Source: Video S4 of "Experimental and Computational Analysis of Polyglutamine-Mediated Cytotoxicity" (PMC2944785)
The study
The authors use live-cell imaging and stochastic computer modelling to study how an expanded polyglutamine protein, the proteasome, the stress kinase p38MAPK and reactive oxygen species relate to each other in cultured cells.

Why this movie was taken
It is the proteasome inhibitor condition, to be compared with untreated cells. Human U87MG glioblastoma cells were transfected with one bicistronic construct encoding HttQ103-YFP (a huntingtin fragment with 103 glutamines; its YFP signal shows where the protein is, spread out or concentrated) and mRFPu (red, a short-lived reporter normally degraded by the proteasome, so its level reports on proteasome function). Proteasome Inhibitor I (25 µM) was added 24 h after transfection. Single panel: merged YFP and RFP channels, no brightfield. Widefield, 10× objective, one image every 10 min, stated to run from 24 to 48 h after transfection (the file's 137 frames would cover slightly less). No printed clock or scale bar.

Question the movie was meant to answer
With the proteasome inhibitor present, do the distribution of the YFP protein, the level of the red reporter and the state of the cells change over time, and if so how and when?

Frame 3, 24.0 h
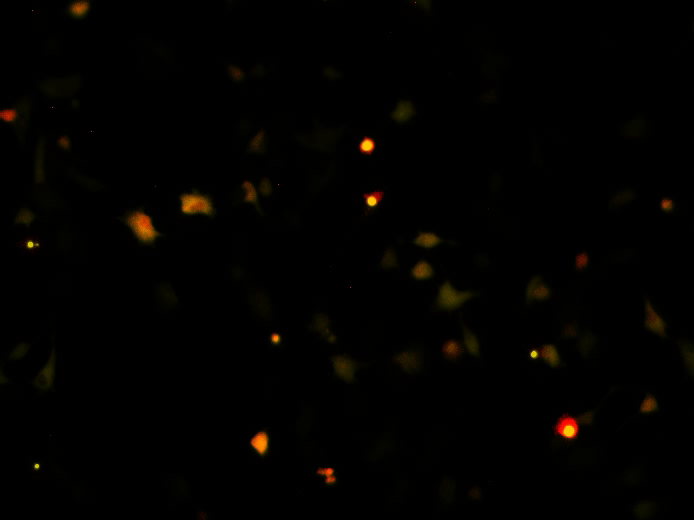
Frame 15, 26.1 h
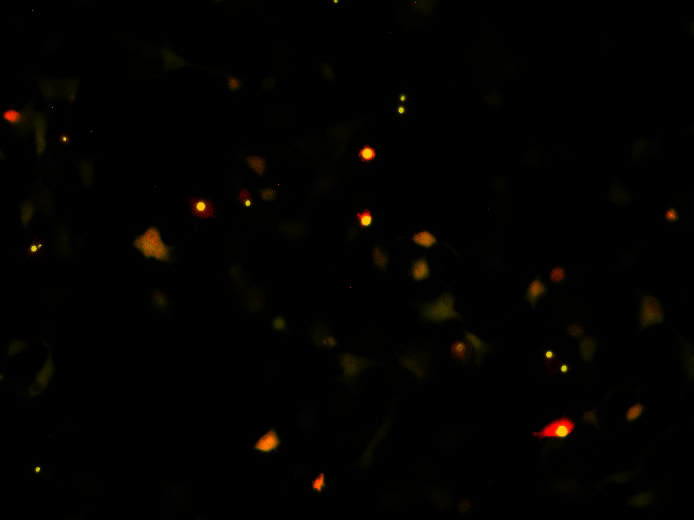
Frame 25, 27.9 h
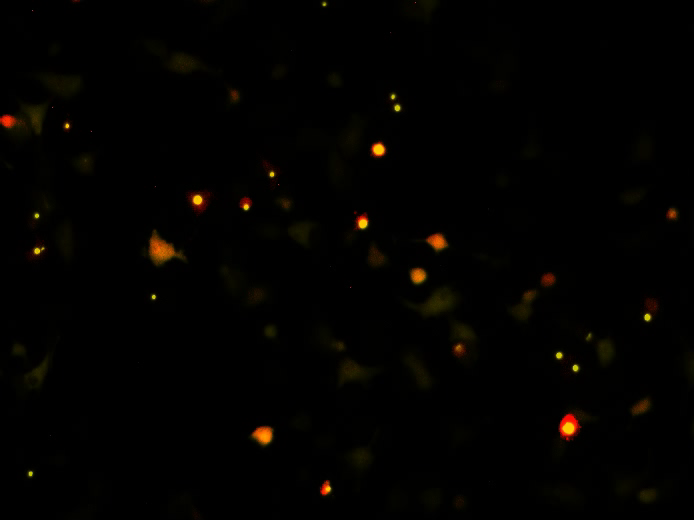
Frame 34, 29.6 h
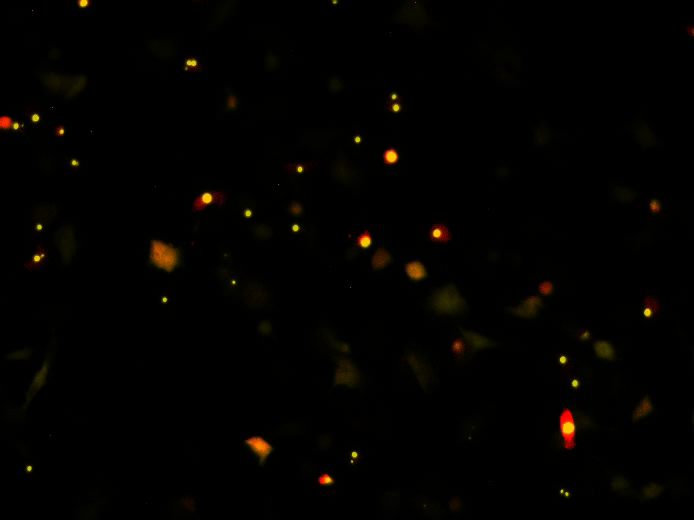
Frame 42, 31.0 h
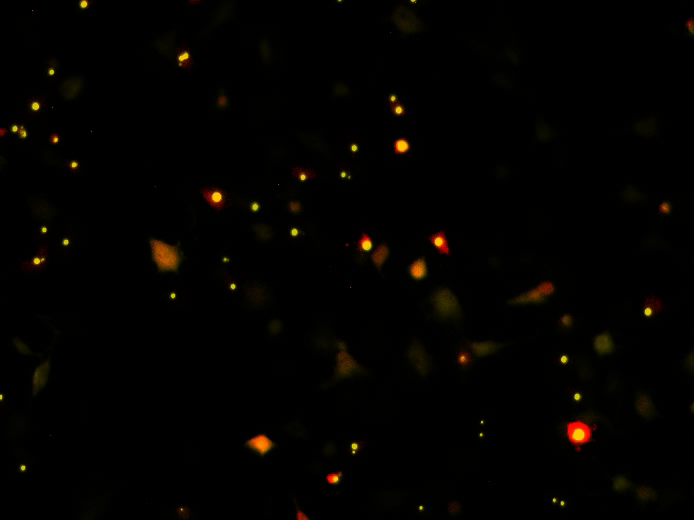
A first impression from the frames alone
MRFPu rises relative to soluble HttQ103-YFP for hours before several cells form an inclusion. Frames: these cells begin with a YFP-dominated diffuse signal and become progressively richer in mRFPu while still unseeded. The clearest case is the cell right of centre, which is almost purely YFP-like at 24 h, mixed by about 33-38 h and strongly mixed by 41.7-42.4 h, just before it seeds. Knowledge: both proteins come from one message, and mRFPu should rise relative to YFP when degradation fails. Inference: degradation may fail before nucleation in these cells, so the inclusion would not be its cause; failing proteolysis might even set seeding time better than expression level does. A ratio is less sensitive to rounding than brightness, although clipping, YFP bleaching and bleed-through could bias it. Very dim cells, such as the one seeding at 36.9-37.1 h, convert without an obvious shift, so this would be one route, not a rule. The notes do not describe this order of events.

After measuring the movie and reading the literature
Red reporter rises before some cells form clumps
With the proteasome blocked, some cells pile up a red reporter of failed protein disposal for hours before their huntingtin fragment collapses into a clump (4 of 8 cells that could be followed for four hours beforehand), but other cells clump without it, and the movie cannot show that the rise decides when clumping happens.

Huntingtin with a long glutamine tract is first spread through the cell and later condenses, within a few frames, into a bright inclusion. The first reader noticed that several cells turn redder, gaining a short-lived proteasome reporter, for hours before this collapse, and proposed that failing degradation comes first and may set the timing.

The colour change is real but not general. In the main cell the reporter/YFP ratio stays near 0.1 for about seven hours and then climbs to about 1.0 before seeding near frame 107; summed YFP barely changes while summed reporter rises about twelvefold. The other four named cells also redden first. Among 8 other verified seedings with a full four-hour record, 4 rose by more than 0.2; cells 25, 36, 42 and 102 did not. Cells without a clear lead include ones well lit in YFP. In untreated cells 1 of 11 rose that much.

Does the rise matter for seeding? This could not be settled. Two of 10 tracks in which no inclusion was ever detected also rose by more than 0.2; the clearest, cell 40, became strongly red and stayed inclusion-free to the end. The difference from seeders, 4 of 8 against 2 of 10, points towards the first reader's view but is far from decisive (p=0.32). At matched time and YFP brightness the ratio itself carries no signal (mean rank 0.49, 13 cells). Its slope does, but YFP is rising at the same time, and after allowing for that nothing remains. That correction may be too strong. YFP level ranks higher in seeders in three of four movies, same direction in the fourth. An earlier comparison of mine used cells that seeded later as controls, and I have withdrawn it.

The simplest account is that a proteasome substrate accumulates in the presence of a proteasome inhibitor, by different amounts in different cells. That an inclusion did not cause the earlier rise is fair for the named cells. That degradation failure caused the inclusion is untested: the video is compressed and contrast-set, the ratio partly follows brightness, and there is no stable red control.

The order of events is already the source paper's claim, in the title and traces of Figure 2 and in its threshold statement; Figures 3, 5 and S2 add population means and simulations. A review I opened credits the same order, with the same reporter in neurons, to Mitra and colleagues in 2009. What I did not find in the paper is the ratio and the count of cells that seed without it. Video S3 is the same field with brightfield, so it adds no replicate.

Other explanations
A. Failing proteolysis sets seeding time in a subset (first reader's stronger form): about 20%. For: 5 named cells, 4/8 against 2/10, the raw slope test. Against: no effect of ratio level, no effect of slope after YFP change, seeding at q<0.2, and #40 reddening without seeding. Would need many more cells and raw channels.
B. Display: a subtracted red floor makes q climb as cells brighten or round. About 10% as main cause, a likely contributor. For: change in q tracks change in log G here (r=0.67; 0.21 in S2 and S6), so the ratio is not immune to rounding. Against: the target would need a floor of about 70 grey levels (my estimate); cells of equal YFP have little red (#42, #102).
C. mRFP maturation lag or IRES timing: about 5%. For: would raise the ratio with time anywhere. Against: 0 of 13 never-seeding tracks in untreated S2 rose >0.1 per 4 h on average.
D. YFP bleaching or bleed-through: about 5%. Against: YFP is flat or rising in the rising cells and young inclusions show R≈G; a single-fluorophore control is not available.

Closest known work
PMC2944785 (opened, the source) is nearest: same movie, same order of events, shown with one trace per condition. Left as new: only the YFP-normalised ratio and the count of seedings with and without a rise. PMC3462393 (opened, review): says Mitra, Tsvetkov and Finkbeiner 2009 (original not found or opened) used mRFPu in single neurons and saw a significant drop in proteasome activity just before inclusions formed. Same reporter and order; differs in cell type; the review passage mentions no inhibitor. PMC2662425 (not opened; title and opening only): GFPu does not accumulate in R6/2 neurons.

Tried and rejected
Withdrawn: "non-seeding cells drift at least as often", because that set held future seeders; rerun with never-seeding tracks. Collapse-only seeding definition missed the bright pair; replaced by events checked by eye. First named-cell tracker lost the bright pair; redone. #42's detector time f44 corrected to about f49-50. Full-window matched rank of 4 h change was uninformative: 0.59, n=6, p=0.44 here; 0.57, n=11, p=0.44 in S2. S3 rejected as a repeat: same field. Several tests were run without multiple-comparison correction. Searches did not surface the Mitra 2009 original.

